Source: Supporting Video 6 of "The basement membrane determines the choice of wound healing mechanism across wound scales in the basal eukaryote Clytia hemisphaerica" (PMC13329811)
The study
The authors wound the single layer of large, flat epithelial cells (about 50 µm across) covering the bell of live, transparent Clytia medusae, and compare how wounds of different types and sizes behave, with and without drugs acting on actin or myosin.

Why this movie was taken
It is part of the drug tests on micro-wounds, which are small gaps made by pressing gently on the bell with a cover slip. Some pass completely through a single cell and others lie between neighbouring cells; both expose the underlying basement membrane, and some contain cell debris. The animal was incubated for 20 min in blebbistatin (6.8 µM), a non-muscle myosin inhibitor, before wounding. Single-panel DIC, no fluorescent marker. Frames 5 s apart, 113 frames (about 9 min); no clock or scale bar is printed. The authors registered their time-lapse videos, so black borders are probably from alignment, not tissue.

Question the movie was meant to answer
With non-muscle myosin inhibited, what happens over time to the wound edges, the gaps and the surrounding tissue, within and between cells?

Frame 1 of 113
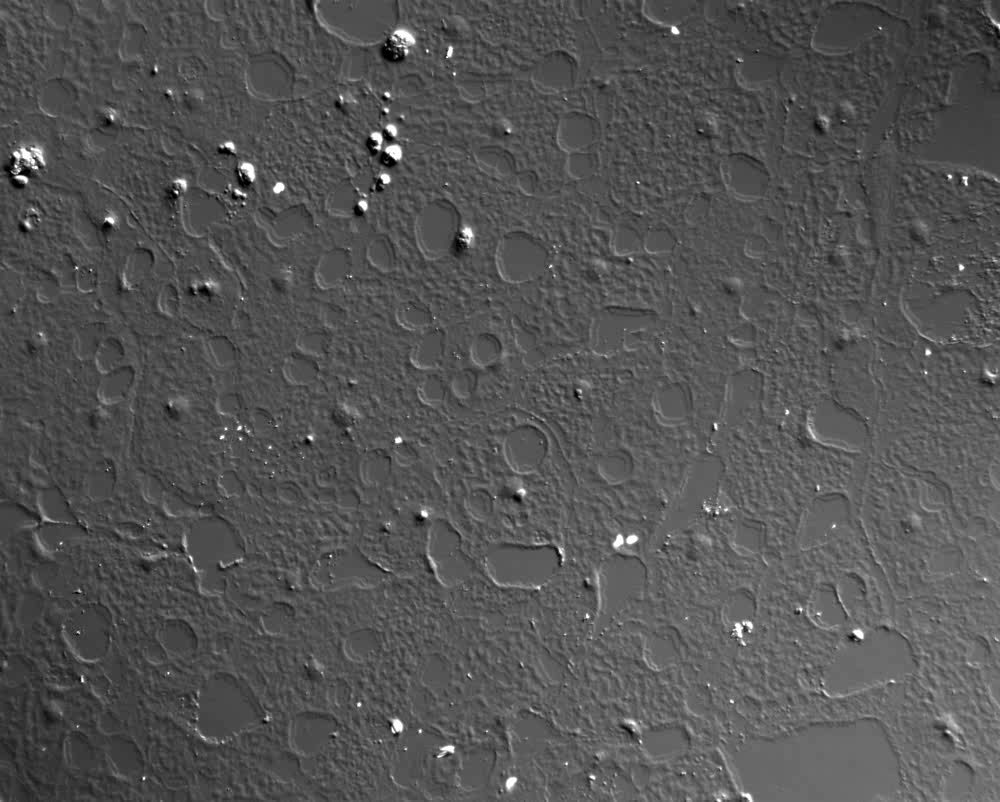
The system is the living skin of a Clytia medusa's bell, a single sheet of very flat epithelial cells lying on a basement membrane, with the jelly-like mesoglea beneath. Earlier work on this epithelium showed that edge cells push lamellipodia across intact basement membrane, that a myosin-driven contraction then tightens the seam where they meet, and that a purse string takes over where the basement membrane is torn (PMC5735930). Blebbistatin should weaken contraction while leaving actin assembly largely available, so the movie tests whether gaps can close by spreading alone.

Pressure has already opened dozens of gaps: smooth floors, presumably bare basement membrane, interrupt the granular cytoplasm. Many small, rounded holes probably pass through single cells, whereas elongated or angular ones, some aligned along faint seams, may separate neighbours; without a membrane marker, that assignment is tentative. Low mounds, roughly one per cell, are probably nuclei. Several small gaps have a stepped double contour, which could be a thin lamella already advancing inside the thicker cell edge. Two much larger wounds reach the limits of the imaged area, one at the lower margin and one toward the outer upper side; below the latter, a cell with coarse contents and a raised rim around a smooth patch is probably ruptured. Other refractile clumps are probably debris. The time since wounding is unknown, and one frame cannot show whether any edge is moving.

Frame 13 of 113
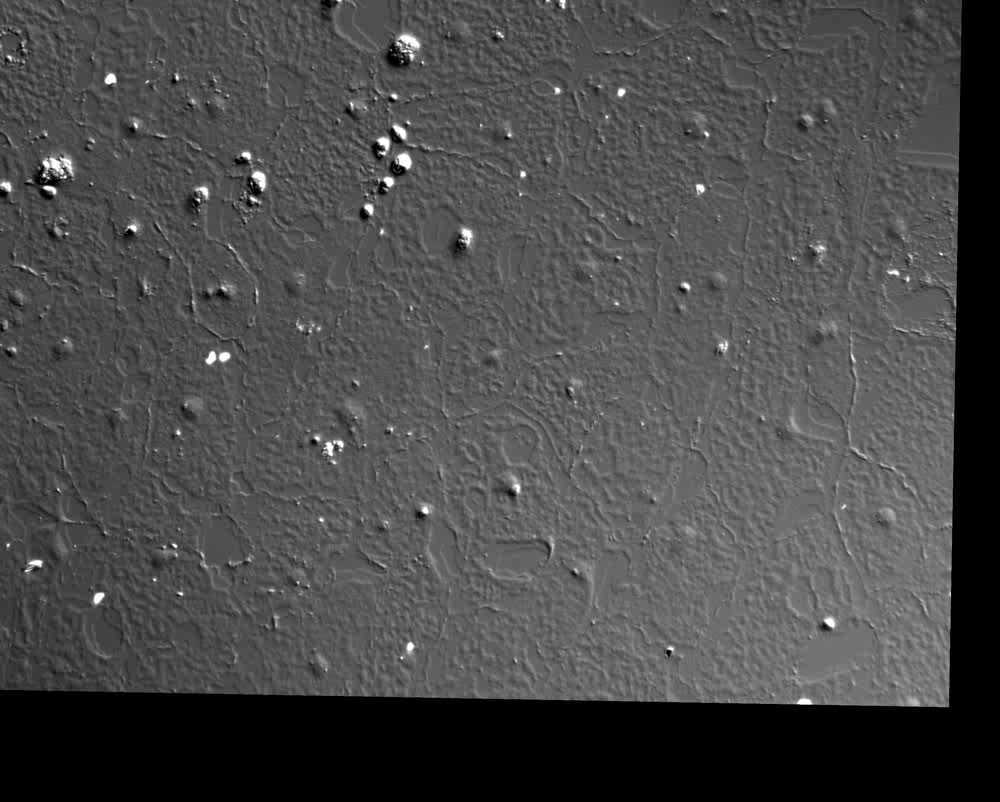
Most small gaps close within this first minute, and they do so with non-muscle myosin presumably inhibited. Their outlines shrink inward and fade steadily from the first seconds, many vanishing by the halfway point as continuous cytoplasm replaces the bare floor. Larger gaps lag but narrow too: smooth ledges step inward ahead of the granular cytoplasm, while some of the original thick rims stay in place. That pattern fits lamellipodia crawling over basement membrane better than a rim cinched by a cable, and supports the earlier reading of the double contours as lamellae. Residual myosin activity cannot be excluded.

Long seams, probably cell borders, meanwhile become raised and beaded. Landmarks on opposite sides of the sheet also draw together by several percent, which a simple image shift would not produce. The sheet is probably relaxing after the cover-slip stretch and crowding at its borders; bell-muscle contraction is another possibility. This shrinkage may assist closure but is far too small to explain it.

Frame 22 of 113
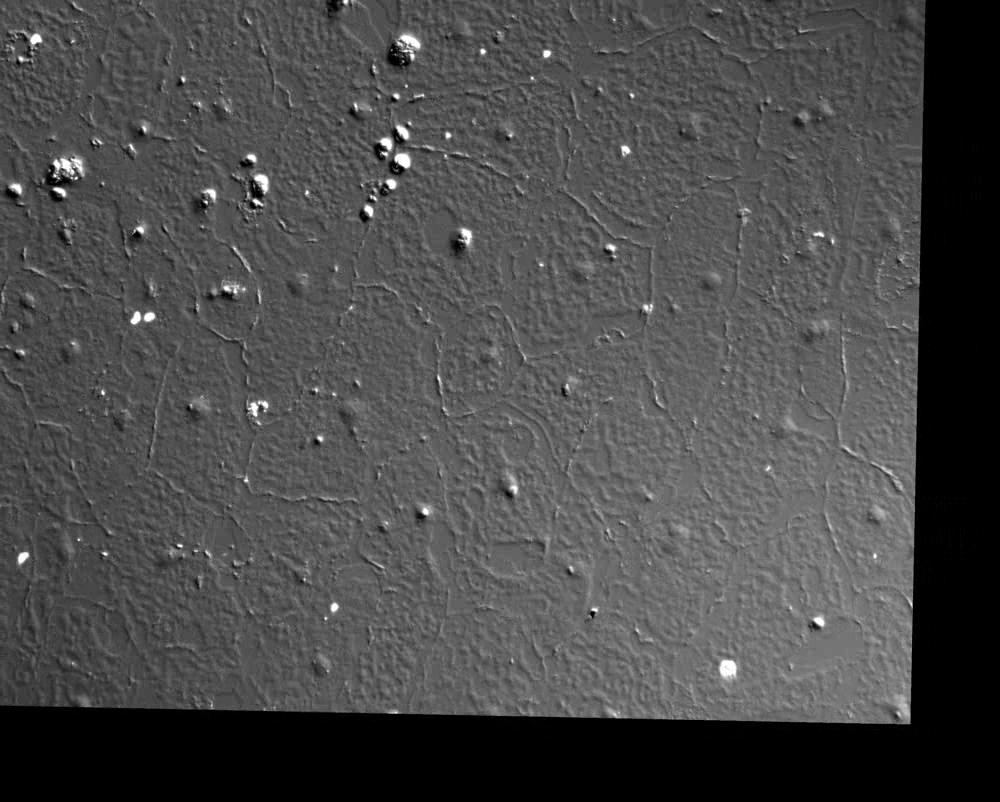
The remaining gaps keep closing, though more slowly, and the surviving large ones dominate what is left. Edge cells narrow several of them to slivers, while the broad gap near the lower margin loses about a fifth of its remaining floor over 45 s. The large wound toward the outer upper side shows the mechanism best: a smooth lamella widens ahead of the thick granular edge on one side while the opposite edge also comes forward, so its inner corner is now about half as wide as at the start. Slow closure here probably reflects the longer distance to crawl and need not mean myosin is required. An elongated gap beside a cell junction narrows until a thin seam runs along its side, consistent with an intercellular gap in which opposing edges meet and rebuild a border. The old thick rim around a central gap also flattens, suggesting that its folded margin is spreading out.

Cell borders elsewhere become more continuous ridges, outlining whole polygonal cells. Tissue landmarks draw together another 2%, almost entirely along one axis, so crowded borders are probably buckling as the sheet recoils or the bell changes shape. The steady course argues against a single muscle beat. Loose debris drifts past independently and is not tissue movement.

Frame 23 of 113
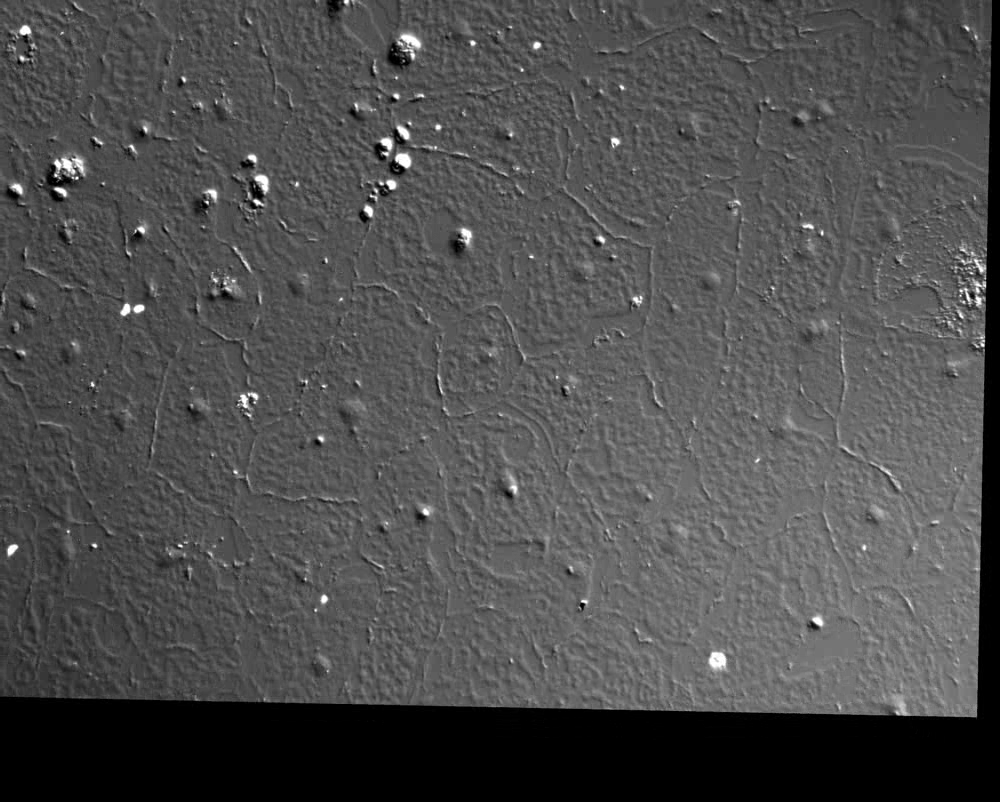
The epithelium barely changes over these 5 s. The broad gap near the lower margin keeps essentially the same outline, and cell junctions stay in register, so closure of the remaining gaps is still slow and no sudden recoil or muscle twitch occurs.

The imaged area has moved, bringing back more of the outer side of the sheet rather than showing new damage. The ruptured cell seen at the start is now nearly whole in view, polygonal with a stippled border and coarse, clumped granules, its contents disorganised beside neighbours with normal, evenly textured cytoplasm. The smooth patch along its edge is smaller than at the start and its thick double rim is gone, so a neighbouring lamella is probably spreading over exposed basement membrane there. Farther up, the large wound is still open, but a smooth, ledged lamella now runs well ahead of its granular edge.

Many loose particles shift together across the stationary tissue, while other clumps stay put, presumably stuck to cells.

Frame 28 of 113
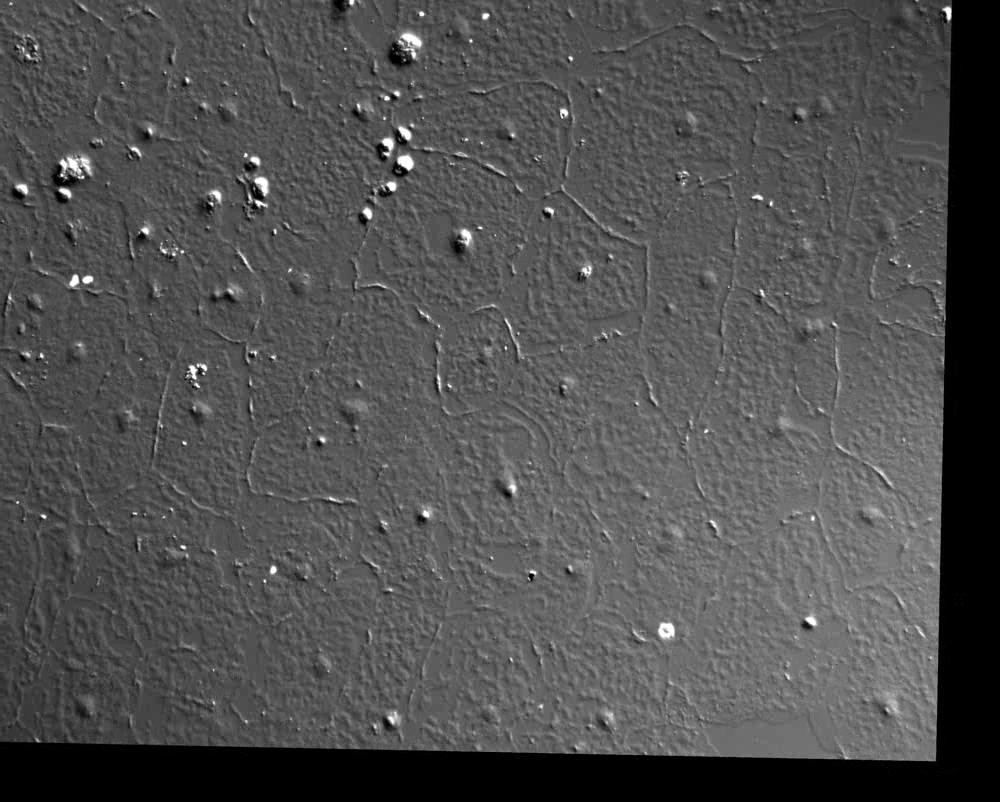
The edge cells are now closing the broad gap near the lower margin: its smooth floor roughly halves in 25 s. Its narrow end fills in and its outline loses contrast, while a smooth patch persists at the wider end. This uneven advance, without the whole rim tightening, fits local lamellipodial spreading over the basement membrane. Smaller central slivers also fade, so closure continues with myosin presumably inhibited. The large wound present at the lower margin from the start is back in view below. One flank that began as a blunt granular edge now carries a broad, smooth ledge, a lamella that keeps advancing over these seconds, while the edge facing the broad gap has hardly moved.

The sheet shortens by roughly another 1% along one axis, with almost no change across it. Several borders running across that axis become more continuous ridges, supporting compression and buckling at cell edges. Passive recoil or slow bell deformation remains possible. The ruptured cell's stippled border also becomes a sharper ridge, perhaps as neighbours press against it, but its coarse contents have largely left the view, so clearance cannot be judged.

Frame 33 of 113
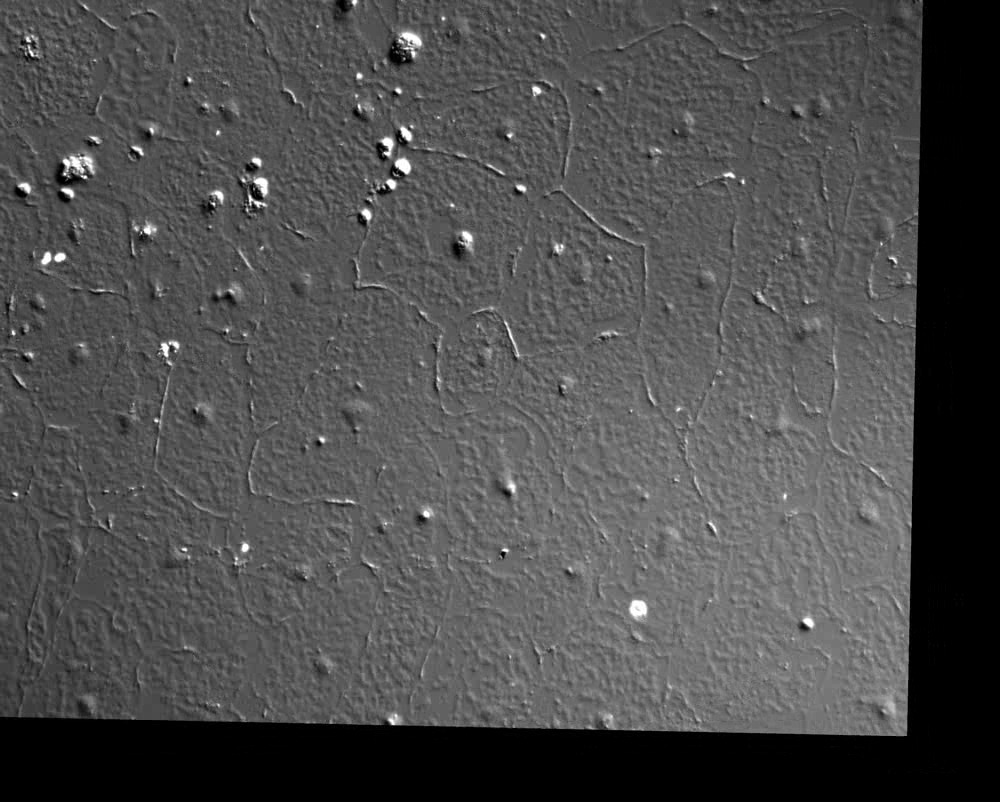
The broad and central gaps are sealing with non-muscle myosin presumably inhibited. Granular cytoplasm now interrupts the smooth patch left in the broad gap, and its outline is almost lost. The nested curved ledges around the central gap flatten progressively, as expected if spreading lamellae have met and the thicker cell edge is thinning into them. DIC cannot show whether junctions have re-formed. The two largest wounds are still open: the upper one narrows as its lamella keeps crawling forward, while the lower one has largely left the view.

The sheet shortens by only about another 0.6% along the same axis, and the raised borders change unevenly: some stay sharp while others become fainter or broken. Recoil is probably slowing, with buckled borders beginning to relax in places.

Many drifting particles keep fixed positions relative to the image border, so they probably sit on the cover slip or optics, or in the fluid above, while the bell slowly slides past.

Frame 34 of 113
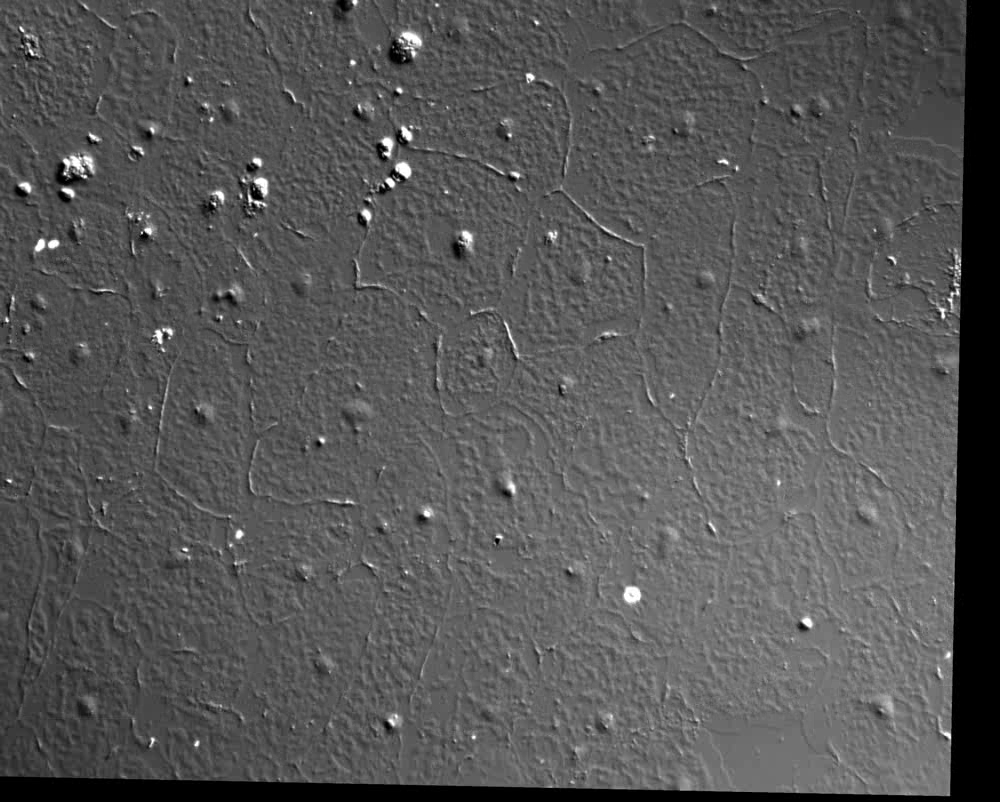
The epithelium changes little over these 5 s: cell borders stay in register and the nearly sealed broad and central gaps do not reopen, so neither a twitch nor renewed retraction occurs.

The viewed area has moved, and the tissue coming back into view shows that repair of the two largest wounds is incomplete. The lower one still has a smooth floor, probably bare basement membrane, but its flank carries a broad lamella and a second thin ledge has appeared inside the edge that had lagged. In the upper one, the lamella and the opposing edge have together closed about two-thirds of the original width at its inner corner. Wide gaps outlasting small ones fits a longer crawling distance, although badly damaged edges or myosin inhibition could also slow them. The ruptured cell still holds coarse, refractile clumps more than two minutes after they were first seen, so its contents have not been cleared.

The drifting particles moved almost with the tissue during this repositioning, which places them on the cover slip or in nearby fluid rather than on the optics.

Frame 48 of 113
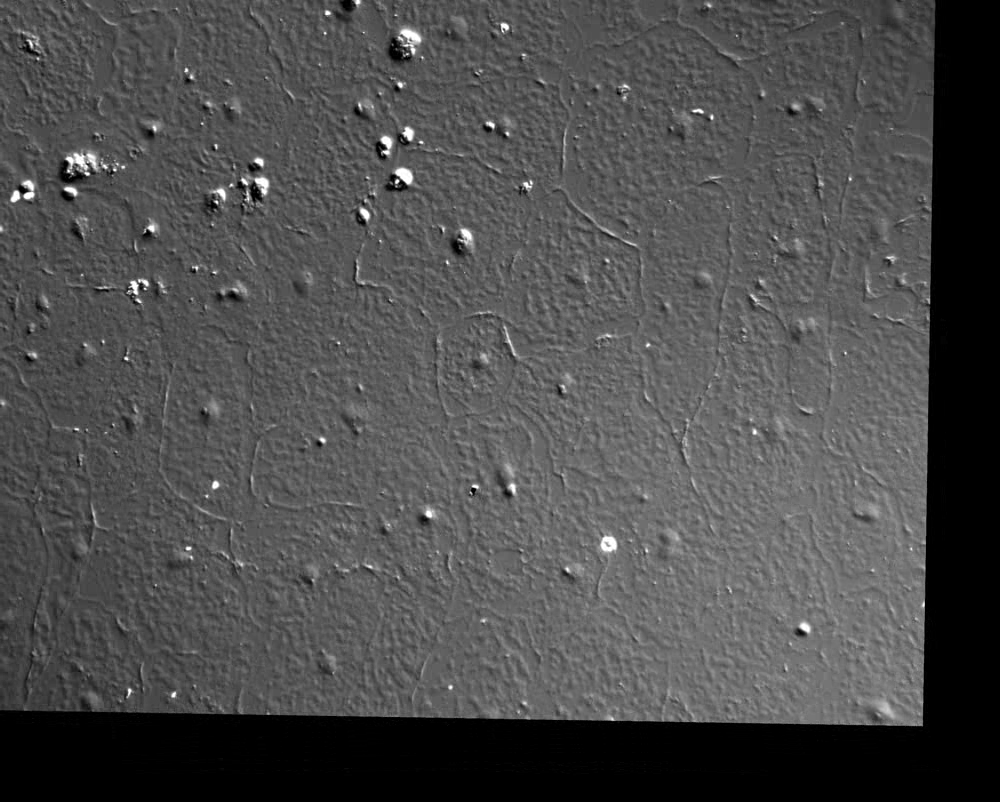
The epithelium is settling after the fast repair phase: its closed gaps stay closed over 70 s, with no retraction. Several ridged cell borders fade gradually, although neighbouring cytoplasm remains resolvable. Landmarks within the sheet keep their spacing to within about 1%, so shortening has nearly stopped and re-stretching does not explain the flattening. The cells are probably redistributing excess membrane and cytoplasm along the borders, although a slight focus change could exaggerate the fading. One small central cell does the opposite, gaining a more continuous outline, so borders are settling unevenly.

The two largest wounds keep closing by crawling. At the lower one, the flank lamella and the ledge on the inner edge both advance before most of the wound leaves view, and the narrow smooth arm above it becomes fainter and more granular; full closure cannot be claimed. At the upper one, the lamella front slows as it nears the granular edge coming from the opposite side, leaving only a thin smooth gap at the inner corner. Such steady advance without the rim tightening is what lamellipodia alone would give, so myosin contraction is probably not needed for this step.

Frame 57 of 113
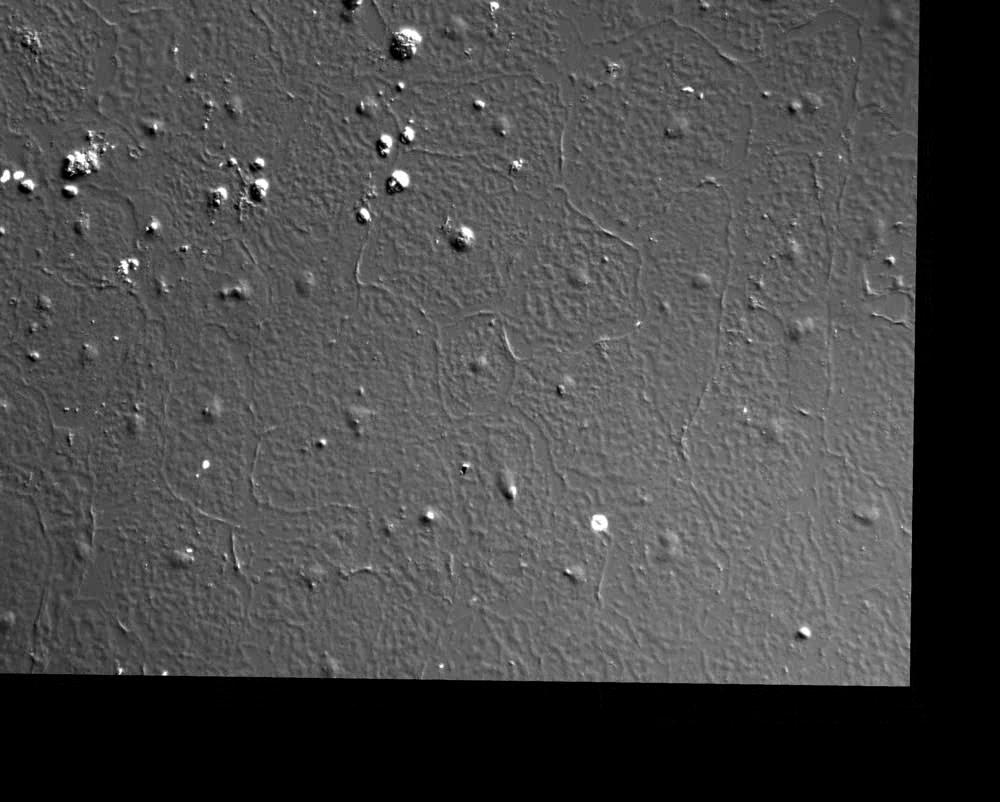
The opposing edges of the upper wound meet at its inner corner over these 45 s, with myosin presumably inhibited. The lamella front from one side and the granular edge from the other join along a thin, irregular line, while the smooth area beyond stays open or thinly covered. No visible contraction follows: the lamella keeps its width and neighbouring cells are not drawn in. In earlier work, blebbistatin likewise let lamellipodia meet but abolished the contraction that normally follows (PMC5735930).

Elsewhere the sheet smooths itself and closed gaps hold. A faint small oval near the lower margin, the last trace of the central gap, loses its outline. In the long, narrow lobe on the outer side, the curved end shortens and flattens stepwise. The small central cell loses part of its recently gained outline, while its upper outer corner and a few neighbouring borders remain ridged. Landmarks lengthen by about 0.5% along one axis and shorten as much along the other, so net stretching does not explain the unfolding; focus may contribute.

Smooth lanes persist between granular areas. Some could already be covered by thin, granule-free lamellae, which DIC alone cannot distinguish from bare basement membrane.

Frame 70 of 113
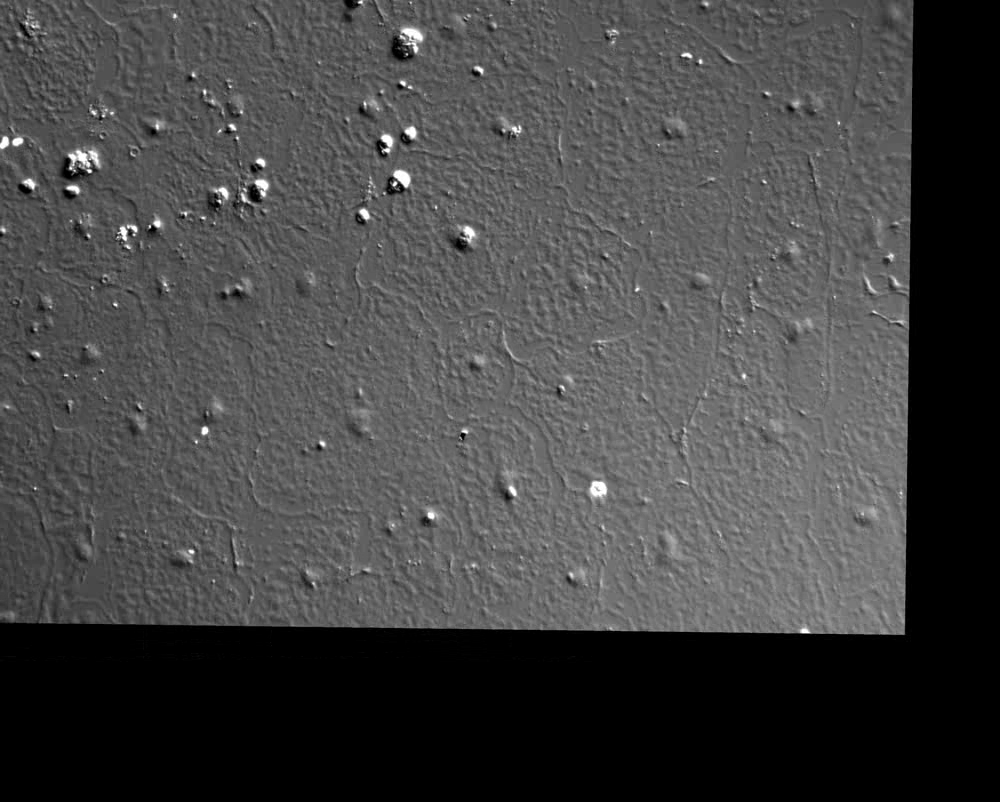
The sheet keeps relaxing at its cell borders over these 65 s, and the repaired gaps stay closed with non-muscle myosin presumably inhibited. The large central cell loses the sharp ridge around its outer side progressively, leaving a faint, wavy, broken line. The adjoining small cell's outline fades further, and a straight border near the lower margin breaks into beads. Tissue landmarks keep almost constant spacing, so stretching is not needed to explain this; crowded edges are probably unfolding locally.

Relaxation is not uniform. One long border on the outer side changes from beaded to a straighter, more continuous ridge, and a short new ridge appears just below a three-cell junction. Such local remodelling makes a focus shift an insufficient explanation.

At the outermost edge, the ruptured cell's raised rim reshapes into separate curved folds, probably as intact neighbours close around it; its coarse contents lie outside the view. At the upper wound's inner corner, the lamella front that met the opposing edge no longer moves and is not pulled tight, as expected if crawling stops at contact and contraction is weak.

